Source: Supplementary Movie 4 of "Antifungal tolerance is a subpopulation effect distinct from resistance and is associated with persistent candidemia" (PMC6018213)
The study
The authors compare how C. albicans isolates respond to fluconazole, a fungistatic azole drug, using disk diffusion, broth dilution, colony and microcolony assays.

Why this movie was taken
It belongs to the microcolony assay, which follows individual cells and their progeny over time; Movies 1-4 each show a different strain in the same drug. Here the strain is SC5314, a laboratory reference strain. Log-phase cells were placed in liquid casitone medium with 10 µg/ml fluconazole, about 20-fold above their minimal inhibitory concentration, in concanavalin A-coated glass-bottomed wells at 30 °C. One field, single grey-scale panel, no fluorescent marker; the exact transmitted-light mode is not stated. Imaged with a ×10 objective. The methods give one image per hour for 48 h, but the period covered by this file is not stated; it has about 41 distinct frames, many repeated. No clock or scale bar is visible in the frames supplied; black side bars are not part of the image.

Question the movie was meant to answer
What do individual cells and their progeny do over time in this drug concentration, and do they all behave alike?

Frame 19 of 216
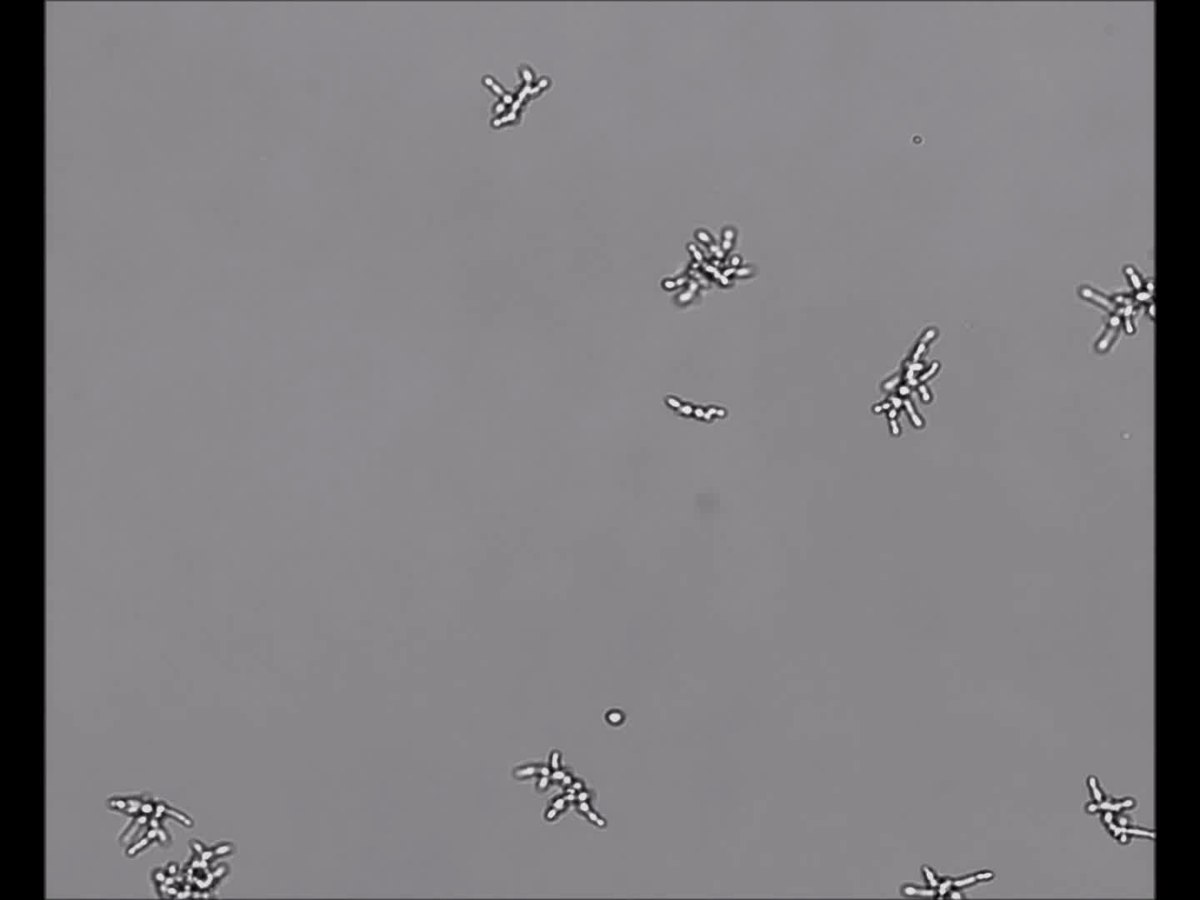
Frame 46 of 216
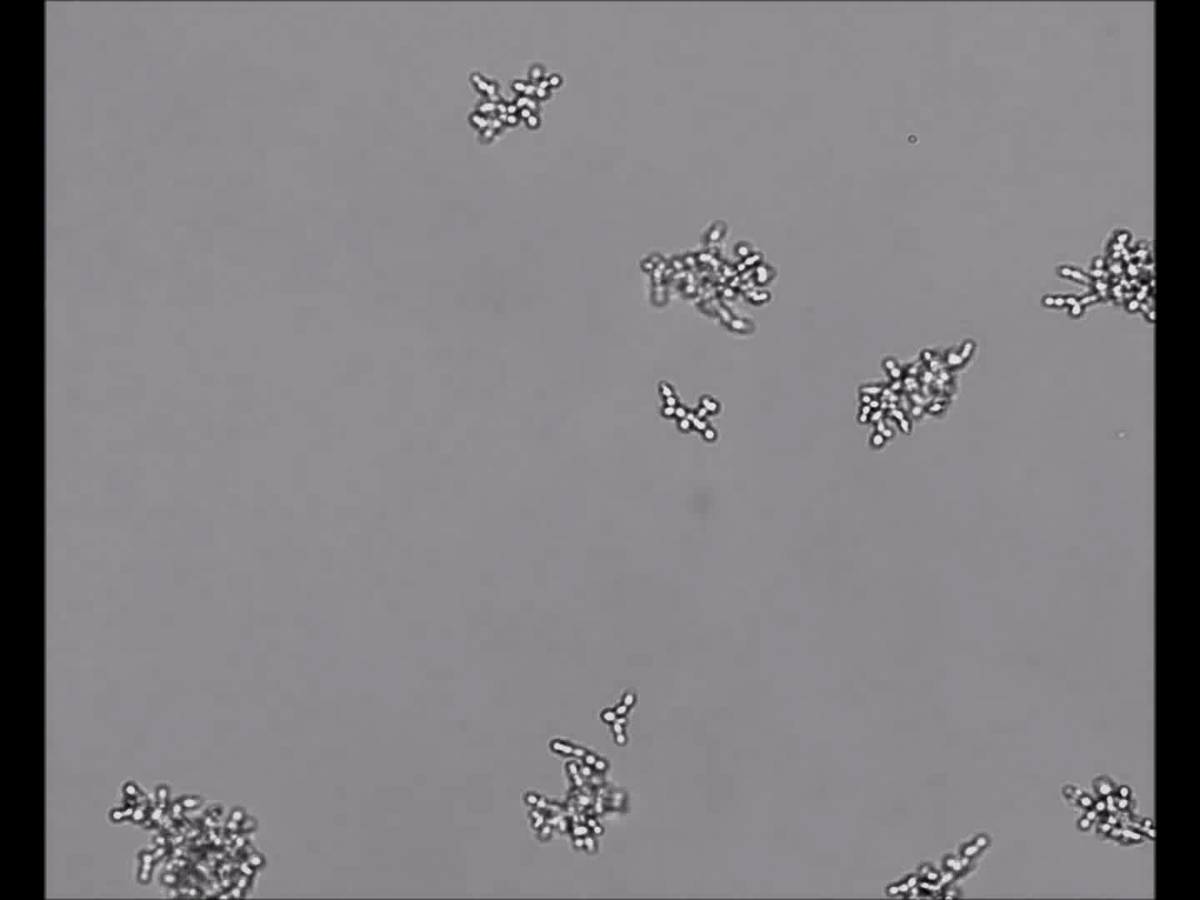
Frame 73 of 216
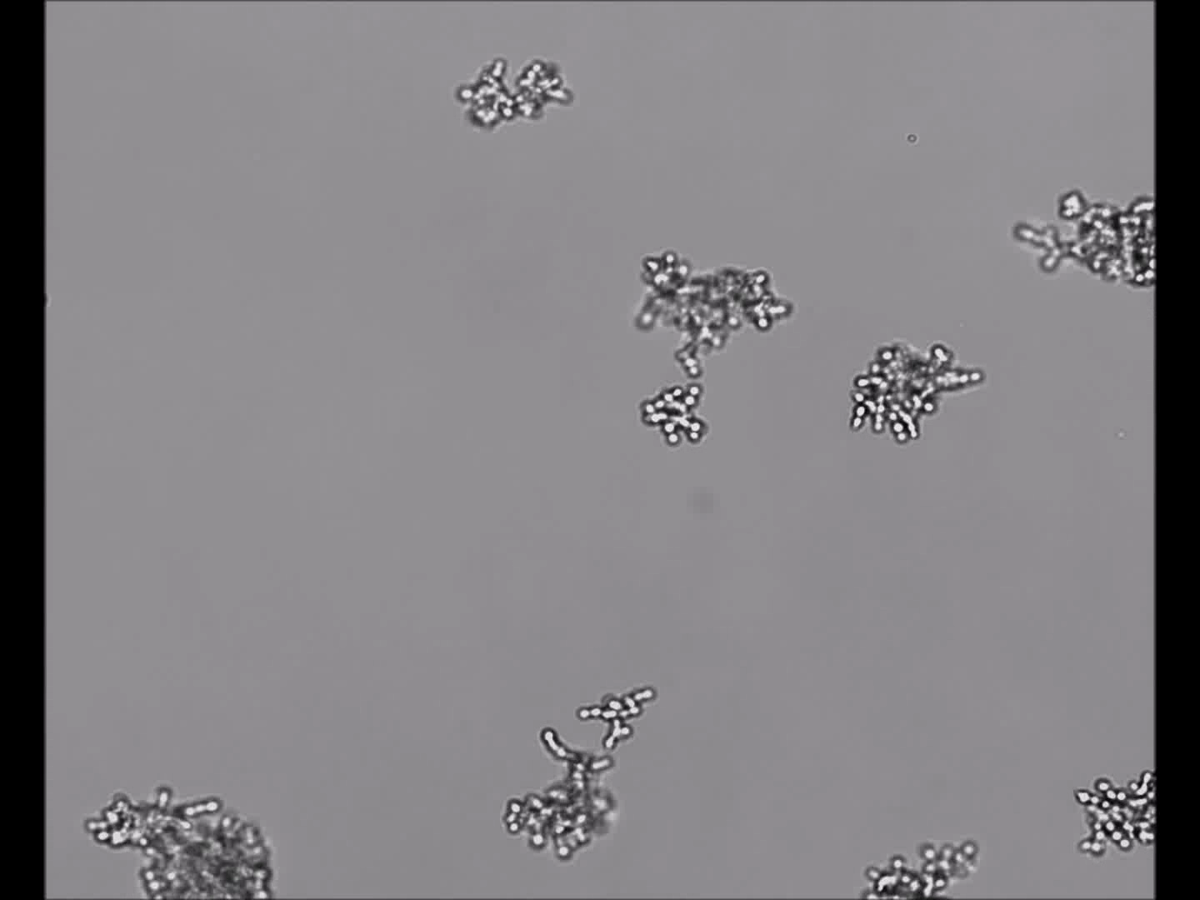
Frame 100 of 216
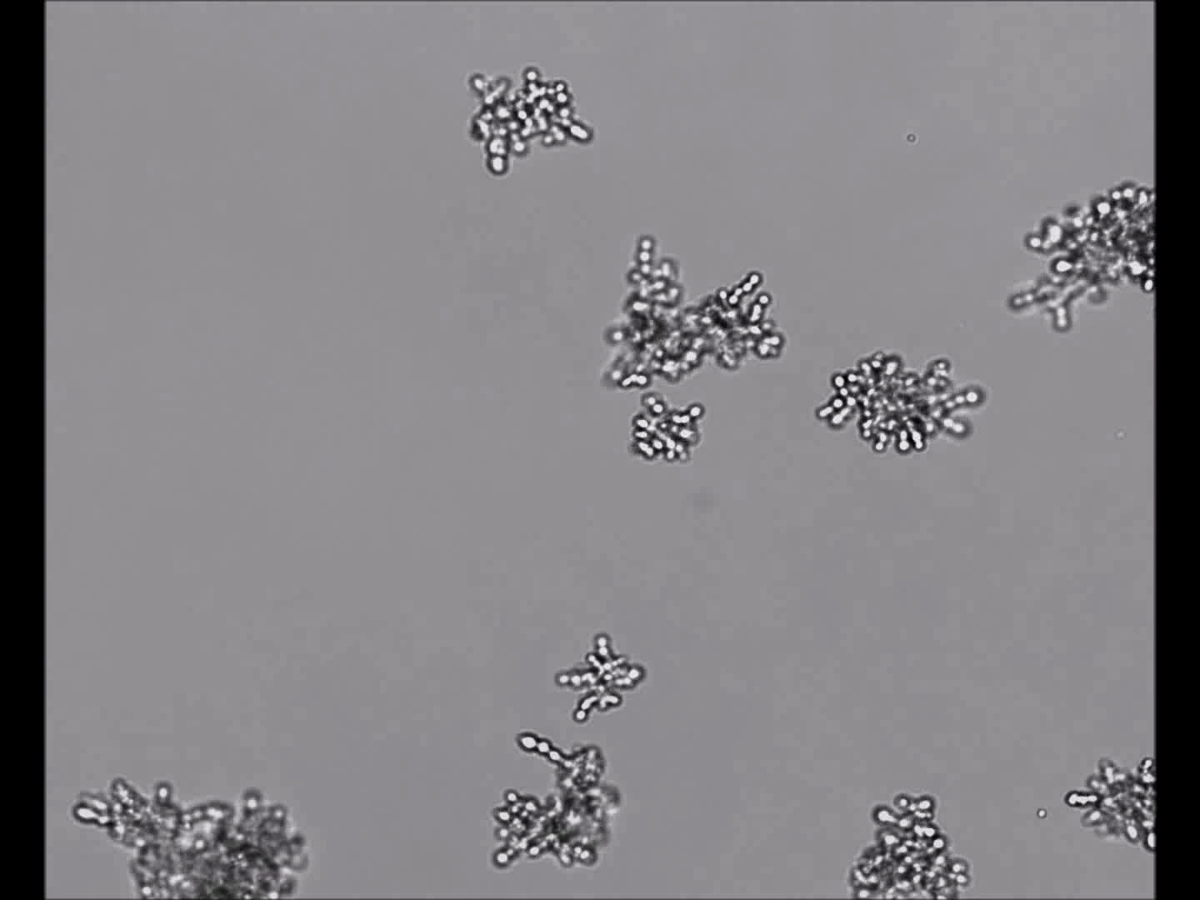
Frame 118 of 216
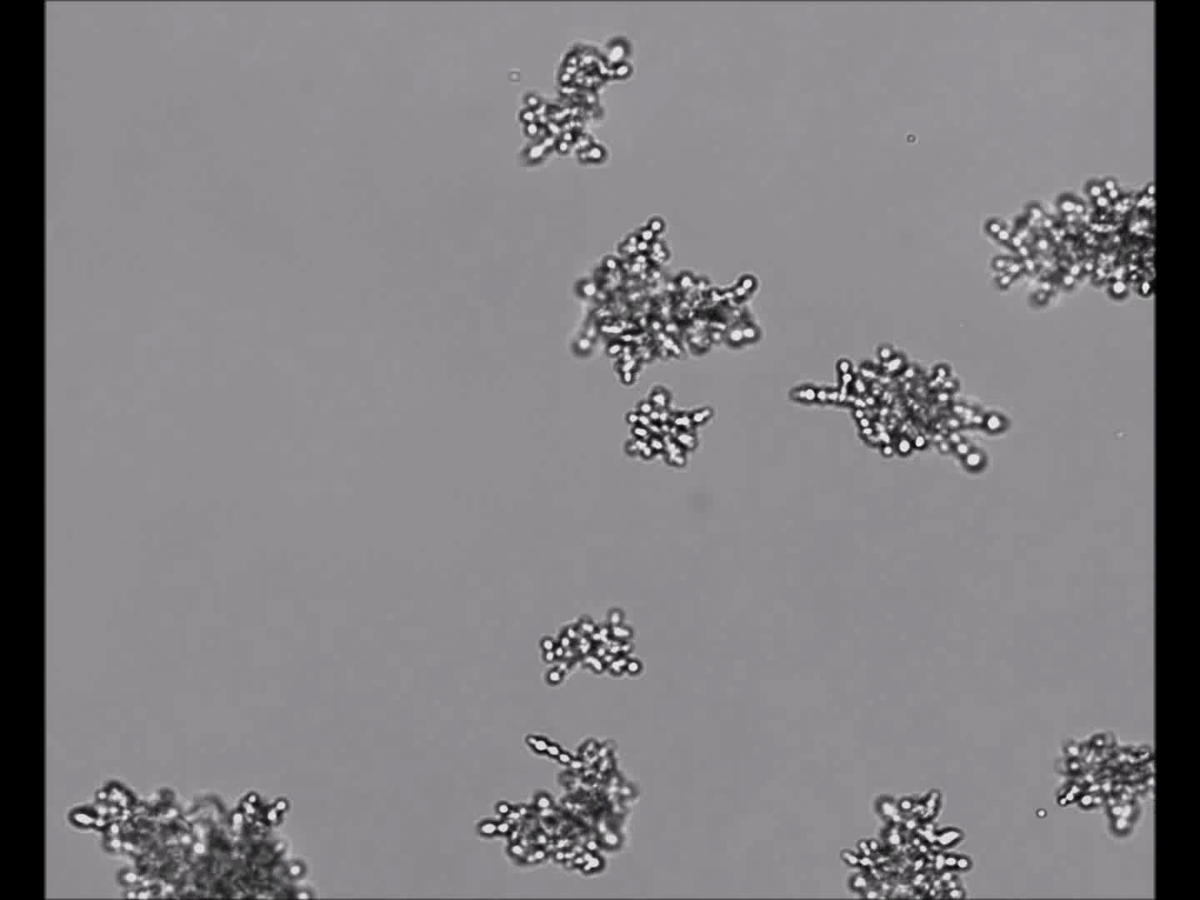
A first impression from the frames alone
A cell with a long lag in fluconazole founds a lineage that overtakes an earlier starter. Seen: the lone cell shows no bud through the first two imaging intervals. It buds by frame 31, is five or six cells by frame 46, draws level with the pair-founded cluster by frame 100 and is clearly larger afterward (area roughly doubling from frame 136 to the end, against about half again). Both lineages share the drug and medium. Inference: the lag and the later sustained rate in drug seem to be separate traits. A delayed cell might keep an undiluted sterol reserve, or might have used the lag to induce ERG genes or efflux pumps. Sterol dilution alone predicts a delayed copy of the same curve, not a higher late rate. With only two lineages, crowding and stacking in the small cluster could also explain the difference.

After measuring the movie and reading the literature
Late-starting yeast lineage replays the same curve
One yeast cell that waited about three hours before budding in fluconazole did overtake a neighbouring cluster, but its growth was a delayed copy of that cluster's for about ten hours, and it later grew no faster than four other clusters at the same size; the cluster it passed was unusually slow.

Candida albicans keeps dividing for some hours in fluconazole and then slows. The first reader noticed a lone cell that waited, then founded a lineage that passed a cluster begun by a pair, and read the later speed as a trait separate from the lag. What would settle that (a drug-free movie, counts in depth, many founders) is not available here; this is one lineage.

The event is real. The cell has no bud in the first three distinct images and a bud in the fourth, image 28. Its area falls to a third of the pair cluster's, reaches it at frames 91-108 with a strict mask (by k12 with all three), and ends 1.6 times larger. From frame 136 it doubles while the pair gains about half. Cells are not seen to pass to it from the group it briefly touches.

The inference fails against the rest of the field. Aligned at the same small size, the late and pair lineages trace nearly the same curve for about 10 hours: the delayed copy that the reader said was missing. They separate afterwards mainly because the pair lags: from 4500 to 9000 pixels it is the slowest of eight clusters, 13.8 h against 6.1 h for the late one. From 8300 to 14,500 pixels the late lineage grows at 0.087/h, no faster than any of the four early starters that cross that window (0.089-0.111/h; two are edge-cut). Its high clock-time rate is thus largely a matter of being smaller. Against this, at equal age it keeps a small advantage at several intervals, so a modest real difference is not excluded. Why the pair slowed is untested: it is compact and beside a large neighbour, and lineages may simply differ.

Overtaking does not repeat: Movie 2's lone late cell stays the smallest. The correlation of early with late rate in this movie has the opposite sign in Movie 3.

One lead remains. At 3-6 h in drug the late cell grew at 0.38/h, above 10 of 10 others (0.05-0.23/h), and slowed about three hours after its own first bud. Across the movies, 3 of 4 slow starters were the fastest at that time; the fourth was not, and the correlation over all lineages is not significant. Slowing that follows growth rather than time in drug would fit gradual sterol depletion, an idea raised in PMC3958355, but nothing here tests it.

The source paper reports variable slowing and appearance times and shows what appears to be this field in Fig. 2b, but measures rates in clock windows and does not align lineages by first bud. I rate the finding an ordinary instance of known lineage variation.

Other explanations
1. Lag confers a better-adapted, faster late state (ERG or efflux induction, sterol reserve): about 10%. For: highest clock-time late rate in the field; small advantage at equal age; rank correlation of early with late rate -0.65, p=0.03, over 11 lineages of this movie. Against: five or more of those 11 touch the edge and the late lineage is one of them; sign is opposite in Movie 3 (+0.56, p=0.08, 11 lineages); no advantage at matched size; Movie 2's late cell stays tiny. Sterols, efflux and gene expression are not measured.
2. The pair grew in depth or was crowded: about 35% as a contributor to its shortfall. For: compact, beside a large cluster, multilayered at the end; darker than the late lineage at most images from k4 to k13. Against: darkness equal at the end (42.6 and 41.4), so depth alone is unlikely to explain a 1.6-fold gap. No z-stack.
3. Lineage variation in late rate unrelated to lag: about 40% as a contributor. For: cluster 9, an early starter, is also slow (12.3 h). Against: cluster 9 abuts cluster 10, so its mask may be wrong.
4. Mask, focus or transfer artefact: under 5%; three thresholds agree, crops show separate clusters.

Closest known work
Nearest: PMC6018213 (source; passages and Fig. 2 opened): same assay, strain and apparently field; reports variable slowing and variable appearance time. Left over: one lineage aligned by first bud.
PMC3348152 (passages opened): the same kind of microcolony assay in S. cerevisiae, broad growth-rate distributions in clonal populations; benign medium, no azole.
PMC3958355 (passages opened): C. albicans keeps dividing for several hours in fluconazole, with gradual ergosterol depletion or toxic sterol build-up suggested; the passages read do not compare late-starting founders.
PMC6018158 (passages opened): colony and single-cell heterogeneity to fluconazole in Cryptococcus, variable sterol content, slower-growth conditions favour survivors; different species, no lag-aligned curves in the passages read.
PMC12642563 (passages opened): variable single-cell lag in yeast after a nutrient shift, modelled as growth at a common rate after the lag, the pattern closest to the delayed copy; theory, no drug.
PMC10699808 (abstract only): heterogeneous single-cell transcriptomes of C. albicans in antifungals.

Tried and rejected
Splices and repeats: only held images and brightness changes in the first images. Three thresholds with opening: same order. Bright-peak counts: late 34, pair 31 at k12; 65 and 49 at the end; undercounted in stacks and noisy at k10-k11. Darkness as depth proxy: no end difference. Early-against-late rate correlation: opposite signs in two movies, rejected as evidence. Early-against-3-6 h correlation: not significant in either. Movie 1 lineage 2 lost tracking, excluded. Nine literature searches found no study aligning azole slowing to first bud; the search covers open titles and abstracts only.

